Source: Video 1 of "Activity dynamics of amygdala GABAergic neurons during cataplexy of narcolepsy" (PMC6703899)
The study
The authors image calcium in GABAergic neurons of the central nucleus of the amygdala in freely behaving mice, with EEG/EMG and behaviour recorded in parallel. Narcoleptic mice (VGAT-Cre, orexin knockout) are compared with control littermates (VGAT-Cre, orexin heterozygous), during undisturbed sleep and waking and during exposure to a predator odour (coyote urine).

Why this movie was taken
It is a sample of the raw imaging data from which single-cell traces were extracted. A Cre-dependent virus expresses the calcium sensor GCaMP6s (brighter when calcium rises) in GABAergic neurons. A head-mounted single-photon miniature microscope views them through a 0.6 mm GRIN lens placed just above the central amygdala. Single greyscale panel; raw footage, described as before motion correction and background normalisation in the usual workflow. Acquired at 10 frames per second, played at 64x speed; no clock or scale bar is visible in the frames supplied. The caption does not give the mouse, its genotype, the behavioural state or whether odour was present.

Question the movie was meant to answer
What does the raw calcium signal look like in this field, and does the fluorescence of individual spots change over time?

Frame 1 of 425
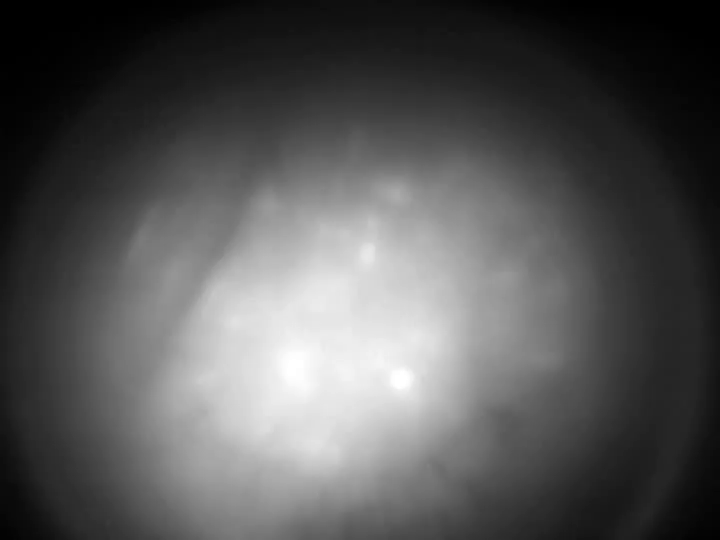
The central amygdala is built mostly of GABAergic neurons, which inhibit each other and send inhibitory axons to the brainstem, including regions that normally hold back the muscle paralysis of REM sleep. Work in narcoleptic mice suggests that, without orexin, this output helps emotion trigger cataplexy. When these neurons fire, calcium enters through voltage-gated channels and binds GCaMP6s, which brightens within a fraction of a second and fades over a second or more, so the sensor reports recent spiking indirectly. The movie asks whether individual neurons change their calcium over time; the mouse's genotype and behaviour are not given.

At the start, a few neurons probably stand out as compact spots: one sharp, very bright soma, a broader bright patch beside it that may be a deeper cell or several overlapping cells, and a fainter spot above them. Most of the glow between them probably comes from dendrites, axons and out-of-focus somata, which single-photon imaging cannot reject. The oblique dark band is probably a blood vessel absorbing light above the labelled tissue. One frame cannot separate active cells from those that simply express more sensor or lie nearer the focal plane; only changes against each cell's own baseline will.

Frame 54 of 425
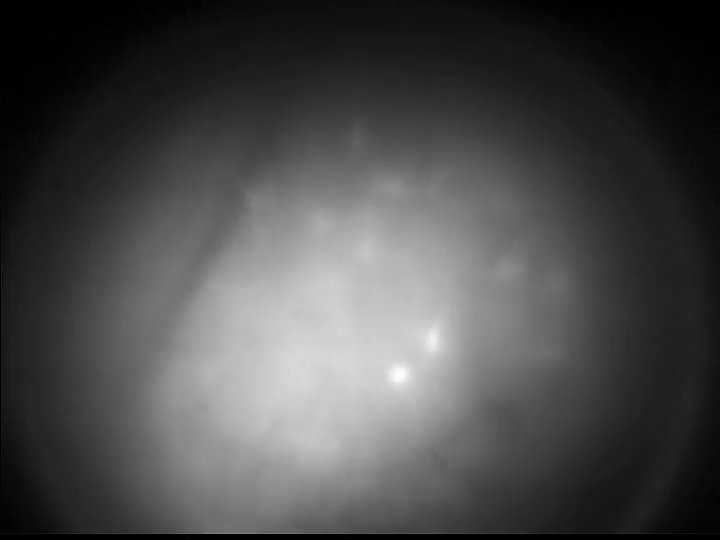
Individual GABAergic neurons now change calcium at different times, so sparse, asynchronous firing is the likeliest explanation. The broad patch glowing at the start dims, recovers near frame 25 and is weak again by 31, which supports reading it as one or more active cells rather than just heavy sensor expression. A soma beside the lower part of the vessel flashes near frame 13 and again near 52, a far-side neuron flares at 31 to 33, and two cells near the far upper margin flash together at 45. The neuron beside the persistently bright soma then switches on and is at its brightest now, after about eight movie frames. The persistent soma dims, then recovers its contrast, so its calcium probably varies while staying high.

The vessel and neighbouring cells stay in place, so tissue shift or lost focus does not easily explain these separate flashes. The whole field also brightens briefly, by about 16% at frame 2 and again near 24. Because the dim rim rises in nearly the same proportion as the tissue, this shared part could be summed neurite signal or simply more light. The diffuse glow ends lower than it began; quieter neurites are possible, but bleaching or weaker illumination could also do this. Without behaviour, none of these cells can be tied to waking, sleep or cataplexy.

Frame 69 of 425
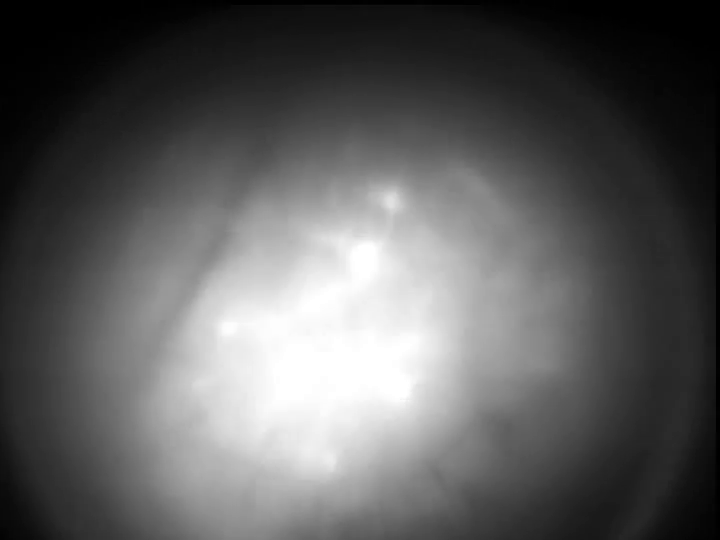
A group of GABAergic neurons probably becomes active together at the end of this interval, after firing that had stayed sparse. First, the neuron beside the persistently bright soma loses its calcium signal, a far-side cell flares at frame 56 and fades, and a cell in the upper tissue brightens modestly. The whole field then brightens by about a fifth near frame 65 and relaxes, without new cells standing out. Then, within one movie frame, that upper cell flares strongly, the cluster above it brightens, a new soma appears near the vessel, a spot at the lower edge stands out, and the central glow surges until it hides the persistent soma's contrast.

A shared excitatory or neuromodulatory input is a plausible cause, since mutual inhibition alone would tend to keep such neurons from firing together. Two components need separating. The selected somata rise well above their own surroundings while the far-side cell does not, which brighter illumination cannot explain. The glow, however, also rises by about a tenth or more out to the dim rim, so that part could be neurites, scattered fluorescence or more light, and the number of neurons recruited is uncertain. Its return also weakens bleaching as the reason for the earlier dimming. An arousal or movement could accompany this burst, but no behaviour is given.

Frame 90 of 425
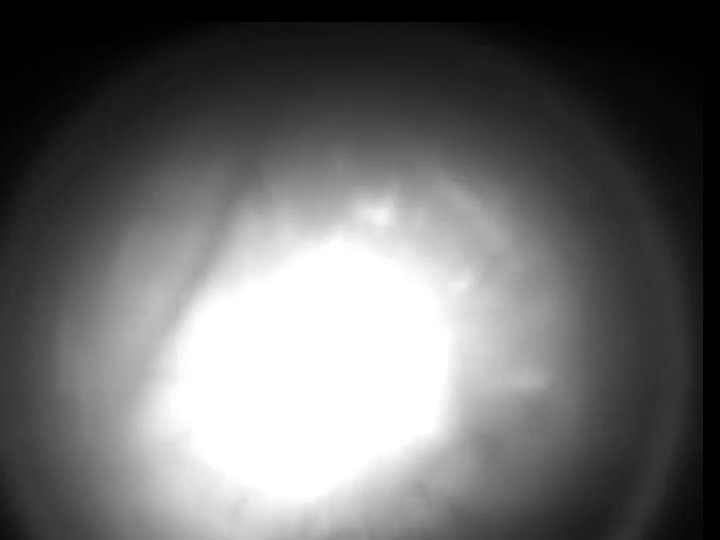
The central amygdala network does not settle after its first surge but surges repeatedly. The central glow floods the image in five brief peaks, near frames 71, 74, 78, 82 and 90, falling back within one to a few movie frames each time. Between peaks the same cells remain lit: the upper neuron, the cluster above it, and an elongated patch at the far upper margin, joined from about frame 72 by one across the vessel. The upper neuron fades by about 86, and as it does, the broad patch beside the persistently bright soma peaks near 84 and fades again, supporting the earlier reading of it as active cells. This pattern suggests one group driven for the whole episode, with sharper shared pulses on top.

The last peak is the largest and hides every central soma in saturation. Two far-side somata stand out in it, but they also do so at the first peak, so recruitment is not clearly wider. At this peak the tissue that is not saturated brightens by about 40%, and the dim rim does so in almost the same proportion. Most of the glow could therefore be summed neurite fluorescence scattered across the field, or stronger light; only the selected cells point clearly to firing. The vessel, cells and borders all shift together at each peak, which looks like frame alignment misled by the brightness, not brain movement. Repeated common input could explain the pulses, but no behaviour is given.

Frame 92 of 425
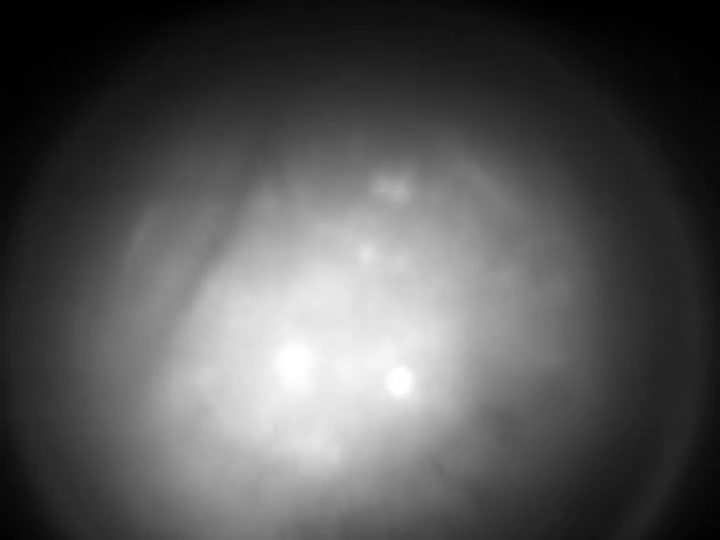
The latest shared surge collapses within two movie frames. If it was synchronous firing, the firing was probably brief: once spiking falls, pumps and exchangers clear calcium from the cytoplasm and GCaMP6s dims. At 64x playback, two movie frames probably span several seconds, enough for this slow sensor to decay.

The neurons do not all recover alike. As the saturated area shrinks, upper-tissue somata and the cell near the lower edge stand out first, then lose much of their signal, and the far-side somata fade almost into the background. The persistent soma reappears still very bright, and so does the broad patch, which had been fading before the surge. Cells in that patch were therefore probably recruited and are still firing or still clearing calcium, although saturation hid their peak.

These differences favour cell-specific activity on top of the shared change. The shared change itself is ambiguous: the tissue that was never saturated loses about a quarter of its brightness, almost equally everywhere, which fits scattered fluorescence from the centre or a fall in illumination as well as it fits widespread calcium decay.

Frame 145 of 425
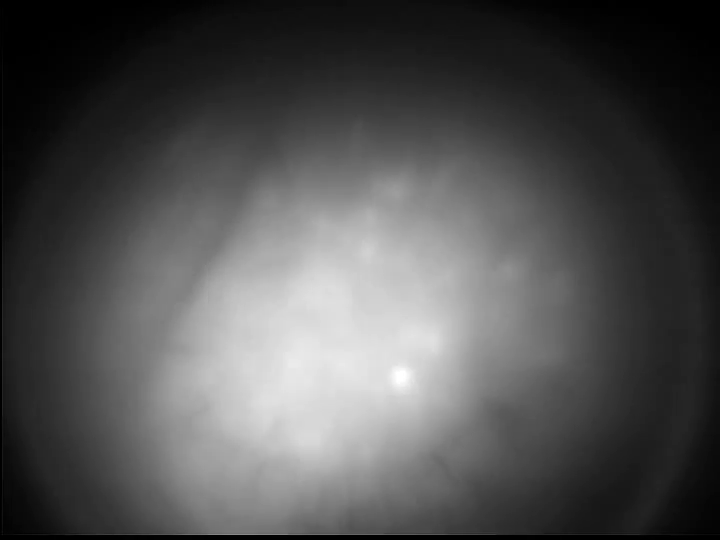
The central amygdala neurons settle back into sparse, sequential firing, with only one small field-wide brightening, near frame 96. The broad patch that outlasted the surge loses most of its calcium signal within about ten movie frames, returning only weakly later, so its glow came largely from active cells and not from heavy sensor expression. A small soma between it and the persistent soma stands out briefly near frame 104, followed by the cell near the lower edge at 110 and then a soma at the vessel-side margin of the bright tissue at 119, each fading within a few frames.

From frame 121 the neuron beside the persistent soma switches on, stays bright for about eight movie frames and is off by 130. The persistent soma enlarges only near 126 to 128, as that neighbour declines and the upper cluster brightens, so these cells overlap in sequence more than they fire as a pair. Shared excitation is possible, though a single overlap could be chance. The larger bright disc is probably saturation and scatter, not swelling. The persistent soma ends moderately bright, so it probably has a high baseline with bursts on top. The glow still fluctuates, but too evenly to explain these separate flashes.

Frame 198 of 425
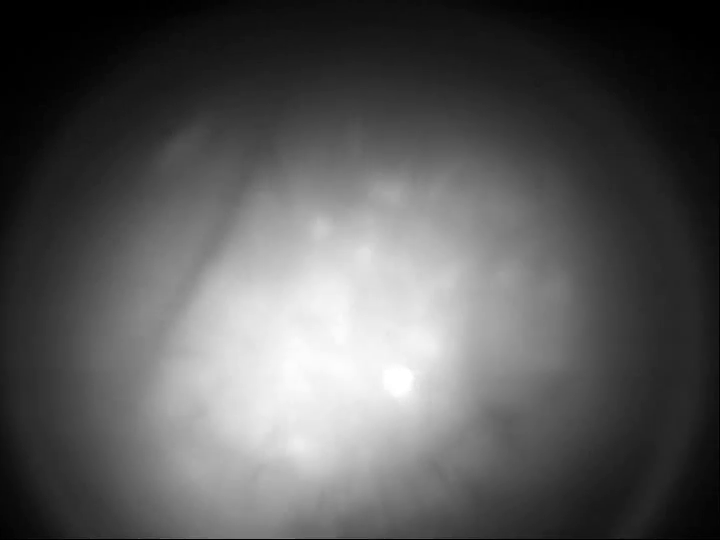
The amygdala network passes through a brief group event and then shifts to a broader, more sustained calcium rise. An upper-tissue cell flashes at frame 146 and the neuron beside the persistent soma is active from about 147. At 155 to 156 several separate cells flash together: one at the far side, one near the far upper margin, the same upper-tissue cell and a small soma in the central tissue. A soma near the top of the vessel follows at 157, and the event is largely over by 160. It involves mostly different cells from the earlier saturating surges, so the nucleus probably holds more than one group that can be driven together. As the glow falls, the upper neuron peaks modestly near 162 and fades gradually, so it is probably driven separately.

From about frame 178 the glow recovers and stays high, though it fluctuates, and ends brightest. Single cells still flash within it: a small neighbour of the persistent soma at 182 and a vessel-side soma at 191. The persistent soma grows until it saturates, and at the end the lower-edge cell, the soma near the top of the vessel and an elongated patch across the vessel stand out. This elevation lasts about twenty movie frames, probably about a minute, unlike the brief surges. A change of arousal state could sustain such recruitment, but behaviour is unknown. The glow rises by about 16% with the dim rim included, so stronger illumination could contribute, but would not explain the different timing of these cells.

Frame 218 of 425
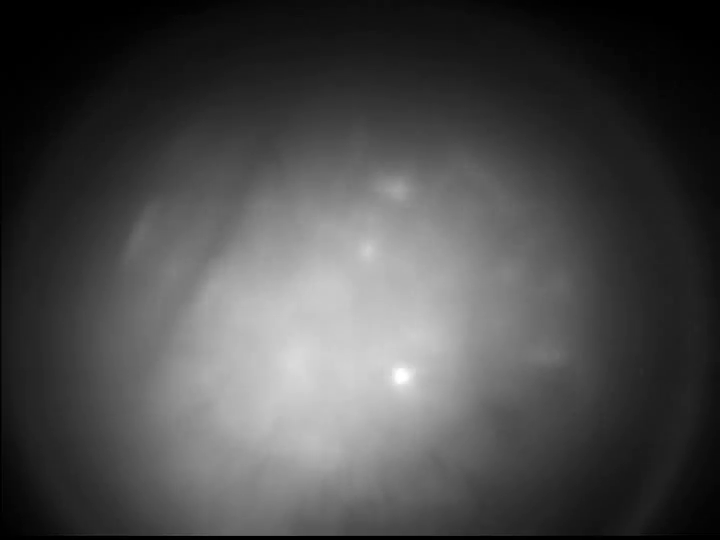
The broad elevation breaks up, and the group of neurons seen in the earlier surges becomes active again, this time without a saturating central glow. The glow dips by frame 202, rebounds at 205 and then falls. In the rebound the upper neuron flares strongly, the cluster above it brightens, and an elongated patch appears at the far upper margin, the same cells that stayed lit between the earlier surges. The lower-edge cell and the soma near the vessel have already lost their contrast, so this is not the set active at the start of the interval.

Afterwards the upper neuron weakens, rises a second time at about 214 to 216 and drops by the end, so it probably fires in two bouts and does not simply let its sensor decay. The cluster above it peaks at 207 to 210, after the glow has begun to fall, and weakens more slowly. The persistent soma stays bright but its saturated disc shrinks.

Across the vessel one elongated patch fades and another gradually appears, as it also did during the earlier surges; off-axis lens distortion may stretch these cells. The return of the same group suggests a recurring common input or shared cell type, and its activity here shows that it does not depend on a brighter field. Lower illumination may add to the overall dimming, but cannot produce these separate rises.

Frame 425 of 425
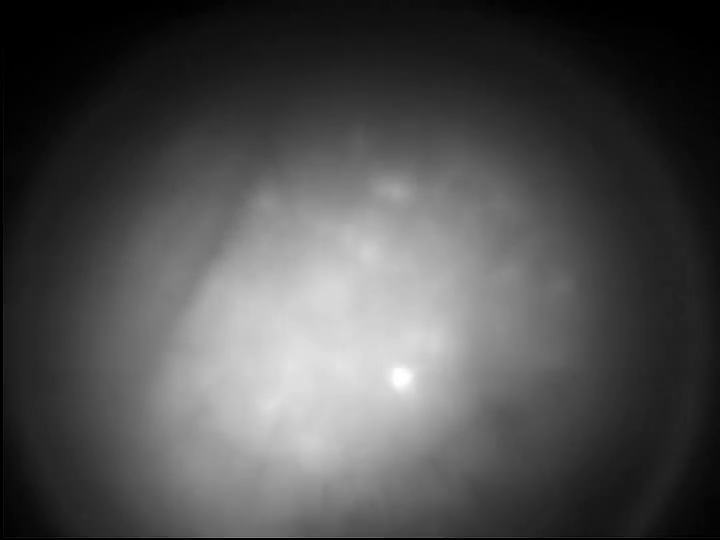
The central amygdala network spends this long interval in sparse firing broken by one clear return of its surge group, and it ends at an ordinary level of glow. Single neurons flash repeatedly on their own: the vessel-side soma several times (strongest near frames 256 and 271), the neuron beside the persistent soma near 252, 327, 358 and 381, and a soma near the top of the vessel at 259. At 283 a small central soma flashes, and two frames later the upper neuron, the cluster above it, the soma near the vessel and the lower-edge spot light up together as the central glow saturates. This is the same set as in the first surge. It repeats at 288, after which the upper neuron and cluster fade over some ten or more movie frames. A recurring common input, or membership of one connected or genetically similar group, could explain such a faithful return.

In the last frames the glow flickers upward three times, at 419, 422 and 424, and then drops. It ends close to its typical level, though above the unusually dim start of the interval. The persistent soma is brighter, a small elongated spot has appeared near the lower edge, the upper neuron has faded into its surroundings and the cluster is somewhat weaker than at the start. The floor of the glow stays nearly level throughout, so progressive bleaching clearly does not dominate. Individual signals do change over time, but the movie cannot link them to cataplexy or any behavioural state.

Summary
Central amygdala GABAergic neurons inhibit one another and send inhibitory output to the brainstem [PMC9174674, PMC10230954]. When they fire, calcium enters and GCaMP6s brightens, with neurites and out-of-focus cells adding a shared glow. There is no clock, so I give movie frames; each probably spans a few seconds.

One soma stays bright throughout and a broad patch is bright at frame 1, but that patch weakens by 31 while other cells flash separately. At frame 69 a group lights up within one frame: an upper neuron, the cluster above it, a soma near the vessel and a lower-edge spot. The glow then surges five times, peaking near 71, 74, 78, 82 and 90, and collapses by 92. Sparse firing returns. Mostly different cells flash together at 155 to 156, a broader rise lasts from about 178 to 198, and much of the surge group is active again from 205 to 218 without saturation. The surge group returns with the glow at 285 to 288. After three brief flickers the movie ends at an ordinary glow level. The floor of the glow falls by several per cent early, then stays nearly level.

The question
The movie answers most of this clearly: fluorescence of individual spots does change. The signal is a few compact spots on a strong, uneven glow, crossed by a vessel that stays in place. The borders show that these frames had already been aligned. Some cells flash for one or two frames, others stay bright for ten or more, and they do so at different times, which argues against focus, illumination or bleaching alone.

It answers only partly how large each response is, because glow and saturation contaminate the signals. The field-wide rises reach the dim rim in nearly the same proportion as the tissue, so calcium and light level cannot be separated for them. It cannot relate any signal to behaviour or genotype.

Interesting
1. *The same group returns (frames 69 to 86, 205 to 218 and 285 to 292).* The upper neuron and the cluster above it brighten in all three; the soma near the vessel and the lower-edge spot join most clearly in the first and last. A common input, or a shared subtype, may bind them. Sure that they recur, unsure why. Test by extracting single-cell traces with background removed, measuring repeated co-activation against shuffled data, and imaging identified subtypes such as somatostatin or PKC-delta neurons.

2. *Repeated field-wide surges (frames 71 to 90).* In striatal cholinergic neurons imaged with GCaMP6s through a microendoscope, the diffuse signal reflects collective firing [PMC6338468]; the same may hold here. But the near-equal rise out to the rim also fits scattered light or stronger illumination. The borders shift at the peaks together with the vessel and cells, so alignment error is likelier than brain movement. Moderately sure of the cell-specific part, unsure of the glow. Test with EEG/EMG, video and a calcium-independent reference fluorophore, then silence candidate inputs.

3. *A persistently bright soma that still fluctuates (frames 1, 92, 198 and 425).* It could fire tonically with added bursts, or express excess sensor or buffer calcium poorly. Sure that it stays bright, unsure why. Test with lower exposure, slice recordings from unusually bright cells, and post-mortem checks of sensor expression and cell type.

